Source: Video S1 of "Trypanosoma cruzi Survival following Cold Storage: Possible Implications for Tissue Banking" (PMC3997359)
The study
The authors store Trypanosoma cruzi, the parasite that causes Chagas disease, either as free trypomastigotes (the extracellular form) or inside infected cultured cells, at room, refrigerator or freezer temperatures, and test the condition of the parasites afterwards. The aim is to inform the handling of donated human tissue.

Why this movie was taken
It belongs to the room-temperature test, meant to mimic parasites in the decaying blood of a deceased donor. One ml of venous blood from a healthy volunteer, heparinized or left to clot, was spiked with 2×10^6 trypomastigotes of strain Y or Tc23 and kept at 22–25°C for 24 h. A sample (10 µl) was then put on a slide and filmed by light microscopy. Which strain and which blood preparation are shown is not stated. Single panel, no fluorescent marker or label; the field contains red blood cells. Filmed at 15 frames per second, so 74 frames would be about 5 s if that rate was kept. Magnification is 200× or 400× (not stated for this movie); no scale bar or clock.

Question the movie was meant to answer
After 24 h in blood at room temperature, are there parasites among the blood cells, and are they motile or not?

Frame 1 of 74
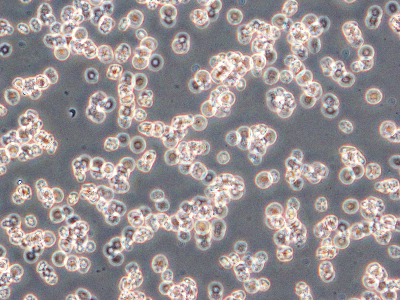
The system is human blood kept for a day outside the body and seeded with *T. cruzi* trypomastigotes, the non-dividing, infective form. Each is a slender cell roughly twice as long as a red cell is wide, with a flagellum attached along its body. Dynein motors in the flagellum burn ATP to bend it, so beating reports that metabolism, membrane and motor still work. In storage, red cells keep consuming glucose and releasing lactate, so the parasites face dwindling fuel and acidifying plasma, although room temperature itself is familiar to a species that also lives in insects.

Most red cells have kept their membranes, showing sharp, refractile edges as single discs or in irregular clumps. Many look textured, which may be crenation or simply overlap, and a few faint rings are possibly ghosts that have lost their haemoglobin. The plasma gaps suggest a thinned or plasma-rich sample.

Two small bodies do not look like red cells: a dark, hook-shaped one lies free in a plasma gap beside a red-cell cluster, and a bright-centred one sits at the edge of a red-cell pair. Either could be a trypomastigote, though both look short for one. At the spiked dose, red cells in whole blood would outnumber parasites by thousands to one, so even one parasite among the few hundred here would point to a plasma-rich sample or a chosen field. A live one should betray itself by beating, which a single frame cannot show.

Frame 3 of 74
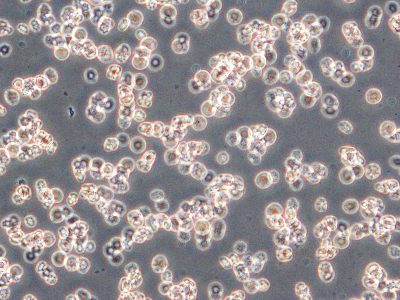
A trypomastigote is probably alive and bending in the plasma gap beside a red-cell cluster. Within two frames (about 0.13 s at the filming rate), a dark, hook-shaped body opens into a kinked one, then a wavier, more upright one, while nearby red cells hold their positions and a neighbouring speck drifts by less than a tenth of a red-cell width. Brownian motion could turn a rigid hook but would not readily add bends, so dynein-driven flagellar beating, deforming the attached body, is the best explanation. If so, this parasite still makes ATP after a day in blood. It has barely changed place, so it is writhing rather than swimming so far.

A second small body, on the edge of the red-cell pair, switches from bright-centred to dark, perhaps another parasite rolling or moving through focus.

The free body looks no longer than a red cell is wide, perhaps because it is curled, tilted or has an unresolved flagellar tip.

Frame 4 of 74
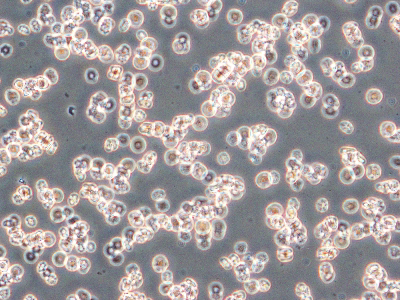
The free trypomastigote keeps flexing: in a single frame (about 0.07 s at the filming rate) its wavy, upright body folds into a tight hook. A small dark speck just beside it keeps its shape and drifts only about a tenth of a red-cell width, and the red cells shift even less, so flow or stage movement cannot explain the folding. The whole field also brightens in this frame, which changes exposure but cannot bend one body alone. Having gone from hook to wave and back to hook, the body is bending reversibly, which strengthens the case for a working flagellum over a stiff, dead cell tumbling. Trypanosome flagella can beat at around ten or more cycles per second, so this frame rate is probably too slow to follow individual waves or count the beat.

The second body, at the red-cell pair, also changes again, from a compact dark arc to a slanted, speckled form with bright spots, while the pair keeps its shape. It is probably another live parasite, although rolling through focus could contribute. Neither body travels appreciably; the movement is bending in place.

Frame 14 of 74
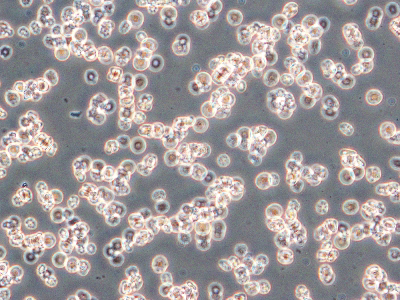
The free trypomastigote keeps beating for another two-thirds of a second at the nominal rate, so its flagellar motor is running continuously. The body alternates between slanted, wavy forms and arched hooks, then extends almost straight by the end. This repeated refolding would require sustained ATP supply and flexible attachment of flagellum to body, making passive tumbling unlikely.

Its net travel is about a third of a red-cell width. Part of that follows the drift that also carries the neighbouring speck and, more slowly, the red cells. A further shift of about a quarter of a red-cell width toward the nearby cluster is shared by neither, so its own beating may contribute, although refolding can also move the apparent centre. Bending still yields little propulsion, whether from weakening, partial adhesion or frequent reorientation.

Even extended, the body spans no more than a red cell's width, so curling alone cannot explain its shortness. Tilt or an out-of-focus flagellum is likelier; its identity still rests partly on the spiking.

The second body cycles through ring, rod and arch forms while staying beside its red-cell pair, strengthening the case for another live parasite, possibly tethered there.

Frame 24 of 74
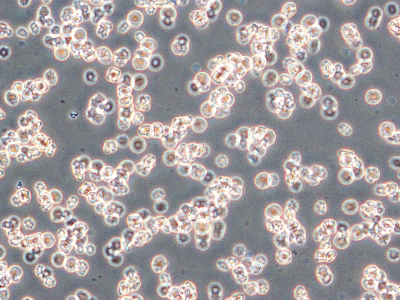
Both trypomastigotes are still beating, so their dynein motors have stayed fuelled through another two-thirds of a second at the nominal rate. The free parasite folds from nearly straight through a wedge into a compact loop, then stays compact, shifting mainly in outline. It may be curling tightly or pointing its long axis toward the viewer; either would shorten its profile, and neither requires weaker beating.

The second parasite is the more active, passing from ring to rod, flat wave and hook, then to a slanted and finally an upright speckled form. It nearly vanishes twice against the edge of its red-cell pair, probably by tipping out of focus. It also moves about a third of a red-cell width along the pair, so a fixed tether now looks less likely. The speck near the free parasite drifts a similar distance in the same direction, so plasma flow could have carried it. The free one lags behind that speck, perhaps through light adhesion or beating against the drift.

A third moving body now shows inside a large red-cell clump. A short, dark, slender line between overlapping cells swings and changes length from frame to frame while those cells stay put. It is probably another parasite, or its flagellum, working between the cells, although the clump hides most of it.

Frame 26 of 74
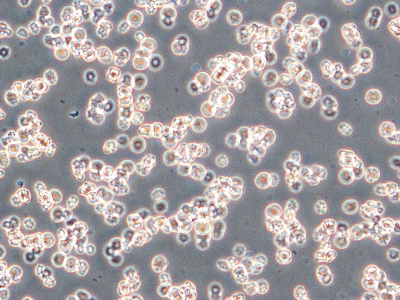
The free trypomastigote uncoils, so the compact phase in my last note was a temporary posture rather than a slowing of its flagellum. It holds a closed loop around a bright centre for one more frame, then within a single frame (about 0.07 s at the filming rate) flattens into a dark, lengthwise body with tapered ends, while neighbouring red cells keep their shapes. The bright gap inside the loop favours tight curling over an end-on view, although a roll could contribute. A body that folds and reopens this fast still has a flexible cortex and a fuelled flagellum. It stays in place, so this stroke gives little propulsion.

The second trypomastigote draws from an upright, angular form into a small ring, then swells into a larger, darker, rounded body. It is probably curling and then loosening, with some roll changing its contrast. It remains beside its red-cell pair, with only a slight shift.

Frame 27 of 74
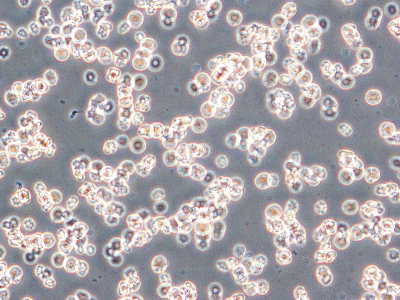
The free trypomastigote throws its body into an S-shaped wave, having lain flatter and kinked one frame (about 0.07 s at the filming rate) earlier. Opposite bends along one body are what a wave travelling down an attached flagellum would produce, though one frame cannot show its direction. A thin, faint thread now extends from the narrower end toward the nearby red-cell cluster. It is probably the free flagellar tip, which would mark this end as anterior and supports the earlier idea that an unresolved flagellum made the parasite look short. Even with the thread, its outline is only about a red-cell width long, so some is probably still tilted out of focus. The nearby speck and the body's centre hardly move, so this bend brings little propulsion.

The second trypomastigote opens from a rounded, compact body into a slimmer dark arch beside its red-cell pair. This fits uncurling, perhaps with some roll, and its flagellum is probably still beating.

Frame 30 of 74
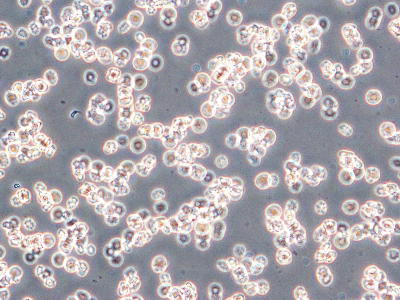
The free trypomastigote completes another quick bend, its S-shaped wave giving way within about 0.2 s at the nominal rate to a single arch around a bright hollow. It first shortens into a compact slant, then kinks sharply, then opens into the smoother arch. Successive different bends fit waves of dynein-driven sliding passing along the attached flagellum, but the sampling is too coarse to tell whether they run from tip to base or the reverse. The narrower end keeps facing the nearby red-cell cluster, which suits an anterior end, although the thin thread is not distinct throughout and remains only a probable flagellar tip. The cell's centre hardly moves.

The second trypomastigote folds from an arch through small, irregular, dimmer shapes into a tight, speckled ring, probably by curling with some tilt through focus. It shifts slightly along the edge of its red-cell pair, which again argues against a rigid tether, but this short move could be drift and does not show swimming.

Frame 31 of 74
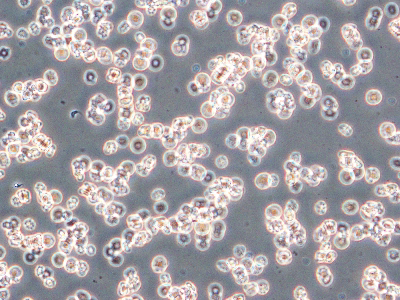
Both trypomastigotes go on beating, and within one frame (about 0.07 s at the nominal rate) each takes a new shape without leaving its place. The free parasite stays arched, but its curve and the bright hollow beneath it are redrawn, as expected if the bend is moving along the body or the cell is rolling slightly. One frame cannot separate these. The second parasite changes more, opening from its tight, speckled ring into a flatter, elongated form with a bright streak beside its red-cell pair. This is probably uncurling, with some tilt through focus.

The red cells and clumps across the rest of the field hold their outlines and positions, so flow or a focus shift is unlikely to explain these changes. The parasites are still spending ATP on bending, but this stroke again produces no visible travel.

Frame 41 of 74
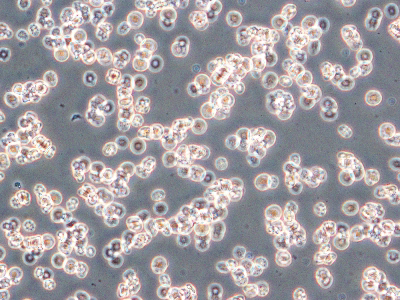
Both trypomastigotes keep beating through another two-thirds of a second at the nominal rate, so neither flagellum shows any sign of running down. The second parasite goes from a flattened form to an upright, compact one, spreads into a flat rod, then folds back into a dark, rounded, speckled form. This reversible cycling fits repeated curling and uncurling, with some roll, but too few frames separate its postures to give a beat frequency. It stays beside its red-cell pair.

The free parasite passes through thick crescents and hooks before opening into a slimmer, shallow arch. It shifts by about a quarter of a red-cell width. Along the drift it keeps pace with the neighbouring speck, while the red cells move much less, so plasma flow explains that part. It also edges sideways toward the nearby cluster, which the speck does not, so beating or refolding must add something.

The slender body inside the large red-cell clump is now more distinct. It lies across a gap between cells, then lengthens into a thin, slanted dark rod, while the cells around it hold still. Active bending is the best explanation, which makes a third live parasite probable.

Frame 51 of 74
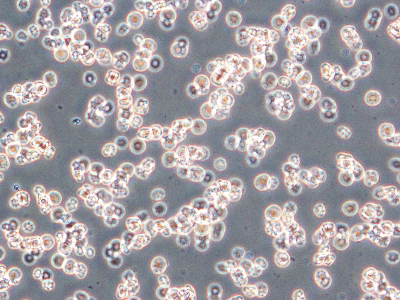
The second trypomastigote now gives its clearest sign of an active flagellum: it draws into a small bright form, opens into a dark zigzag with opposing bends, then curls back into a small speckled ring, all within about half a second at the nominal rate. A rigid body rolling through focus would hardly acquire and lose opposing bends, so this strengthens the case for a second live parasite, with dynein-driven waves deforming its body. Tilt may still add to the changes in brightness.

The free trypomastigote goes from a slim, shallow arch through wavy forms, a hook and thicker crescents to a tight, bright-speckled form. Since it has reopened from a similar posture before, this is probably another curl or tilt, not exhaustion.

The free parasite shifts by somewhat more than a quarter of a red-cell width, farther than its neighbouring speck and in a clearly different direction, so plasma drift alone does not account for it. Refolding can move the apparent centre, but beating probably contributes. Neither parasite is yet swimming clearly. The slender body inside the large clump also keeps switching angle between its red cells, within one or two frames at a time.

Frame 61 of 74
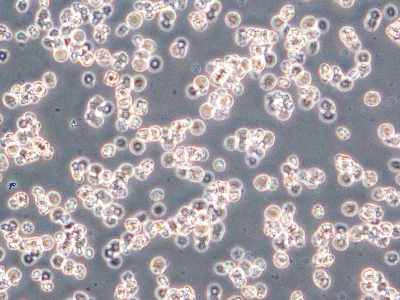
Both trypomastigotes keep their flagella beating for another two-thirds of a second at the nominal rate, so the compact posture in my last note was not the start of exhaustion for the free one. It alternates between slim, dark forms and tight, bright-centred ones, turns more upright, and ends small, bright and angular, as expected from repeated curling with some tilt. The faint thread shows again near the end, reaching toward the red-cell cluster, which supports a flagellar tip on that side.

The second trypomastigote opens from its small ring into a slim, tapered body, bends into a zigzag and then a slanted wave, and ends as a broad hook with a bright spot. The opposing bends return, so its beat is still strong. The gap to its red-cell pair is wider, arguing further against firm attachment.

The free parasite and its neighbouring speck shift in nearly the same direction, by about a third and a quarter of a red-cell width, so plasma drift explains most of this step. The second moves a similar distance in a somewhat different direction, so its beating may add a little displacement. Inside the large clump, the slender body lies as a thin slanted line between cells, moving less than before.

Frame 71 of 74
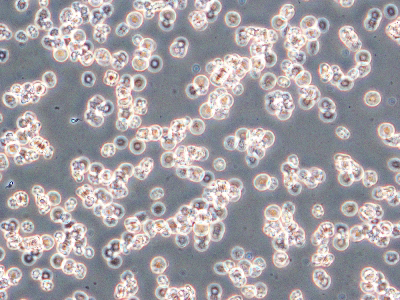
Both trypomastigotes still beat almost five seconds into the recording at the nominal rate, so their flagella have stayed fuelled throughout. The free parasite stays curled around a bright centre for about a third of a second, thickens into a dark hook, recoils, then stretches into a slim wave. While it is curled, the thin thread toward the nearby red-cell cluster is at its clearest, reaching more than half a red-cell width beyond the body. Its recurrence on the same side supports a flagellar tip, and so an anterior end facing the cluster.

The second parasite draws its broad hook into a small bright form, then a ring, before opening into an upright, kinked body and finally a slanted wave, probably by curling and uncurling with some roll. It too trails a thin, faint thread in a few frames, toward its red-cell pair, which is probably its own flagellar tip.

The drift now reverses: red cells, speck and free parasite all edge back the way they came, the parasite by about a quarter of a red-cell width. The second shifts about as far sideways, which refolding or local flow could explain. The slender body in the large clump shortens to a dark spot and then lengthens again, so it is still moving. The two fully visible parasites are motile but show no sustained directed swimming.

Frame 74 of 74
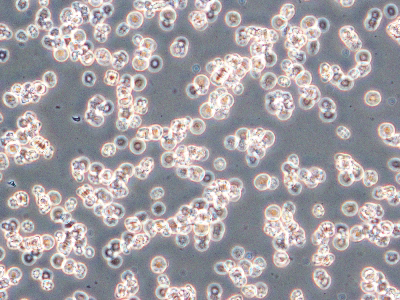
Both trypomastigotes are still beating as the movie ends, each taking a new shape in nearly every frame (about 0.07 s at the nominal rate). The free parasite shortens from a slim form, with its probable flagellar tip toward the red-cell cluster, into a compact loop, extends again, then bends into a dark, shallow cup. The second goes from a slanted wave through a hook to a C-shaped curl, then flattens into an angular, speckled form, probably uncurling with some tilt. Any travel is no more than about a sixth of a red-cell width, which drift of the kind seen in the speck and refolding can explain. The slender body in the large clump straightens into a thin line between cells, so it too ends the movie still moving.

If they are the seeded parasites, two, and probably three, kept ATP supply, membrane and flagellar motor working through a day in room-temperature blood. This fits the known transmission of *T. cruzi* by transfusion, including red-cell units (PMC4607498), but motility alone does not prove infectivity, and so few cells cannot give a survival rate. Without a fresh-blood comparison, poor propulsion cannot be blamed on storage.

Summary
Trypomastigotes move by dynein-driven bending of a flagellum attached along the body. This costs ATP, so sustained beating means that metabolism, membrane and motor still work. In this blood, kept for a day at room temperature, two small bodies, probably the seeded parasites, bend among red cells that mostly keep their membranes. The free one changes shape by 0.13 s (frame 3), then passes through rods, arches, S-waves and tight loops until 4.9 s (frame 74), at the nominal rate. The one beside the red-cell pair cycles through rings, zigzags and hooks over the same period, and neither winds down. A third slender body swings between the cells of a large clump from about 1 s onward and is probably another parasite, mostly hidden.

Plasma drift explains only part of the free parasite's travel. Its nearest speck drifts past it by about a red-cell width, while the parasite edges toward the nearby cluster. The second closes on its red-cell pair by about 0.9 s, then moves away. Neither swims persistently in one direction.

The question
Yes: after 24 h at room temperature, at least two probable parasites, and likely a third, lie among the blood cells, and all are motile. Frames 1, 14, 30, 51 and 74 show the free body as hook, rod, arch, compact form and cup, while neighbouring red cells keep their outlines. Frames 26–27 show it forming opposing bends within 0.07 s, and frames 41–51 show the second parasite opening into a zigzag and closing again. Identity is only partly answered: it rests on the seeding, the bending and a thin thread, probably the flagellar tip, seen on both (frames 27 and 61–67 on the free one, 66 and 69 on the second). The movie cannot give the surviving fraction, infectivity, strain or blood preparation, and immobile parasites could be overlooked. Two or three parasites among a few hundred red cells is more than the seeding ratio in whole blood would give, so the field was probably plasma-rich or chosen.

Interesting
1. The parasites bend vigorously but make little progress. I am confident of this, but not that storage caused it. In Video S2, living parasites in a recovered culture behave alike: two writhe largely in place while another travels about three body lengths in roughly 1.5 s, if filmed at the same rate. Other work on *T. cruzi* trypomastigotes also finds both long and highly confined paths (PMC7522242). Energy loss, surface contact or normal behaviour therefore all remain possible. High-speed tracking of fresh and stored parasites, well away from the glass, would test them.

2. The thick part of each visible body is no longer than a red cell is wide, shorter than expected for a trypomastigote. On the free one, the thread adds more than half a red-cell width, so an unresolved flagellum explains much of this, with tilt and curling. The parasites in Video S2 look about as short, if the two movies share a scale. Partial transformation toward the amastigote is unlikely: it is induced experimentally at about pH 5 (PMC6874342), and the short amastigote flagellum beats only about 0.7 times per second (PMC10128032), whereas these bodies change shape in nearly every frame. Focus stacks and stage-specific antibodies would settle it.

3. Many red cells are clumped and look textured. This could reflect plasma-protein bridging, settling or storage-induced crenation. Clumping is clear and crenation uncertain. The third body suggests that parasites can work their way into clumps, or be caught there; the movie does not tell these apart. Comparing fresh, stored and parasite-free blood, with ATP and pH measurements, would test storage effects; tracking parasites in dispersed and clumped cells would test trapping.

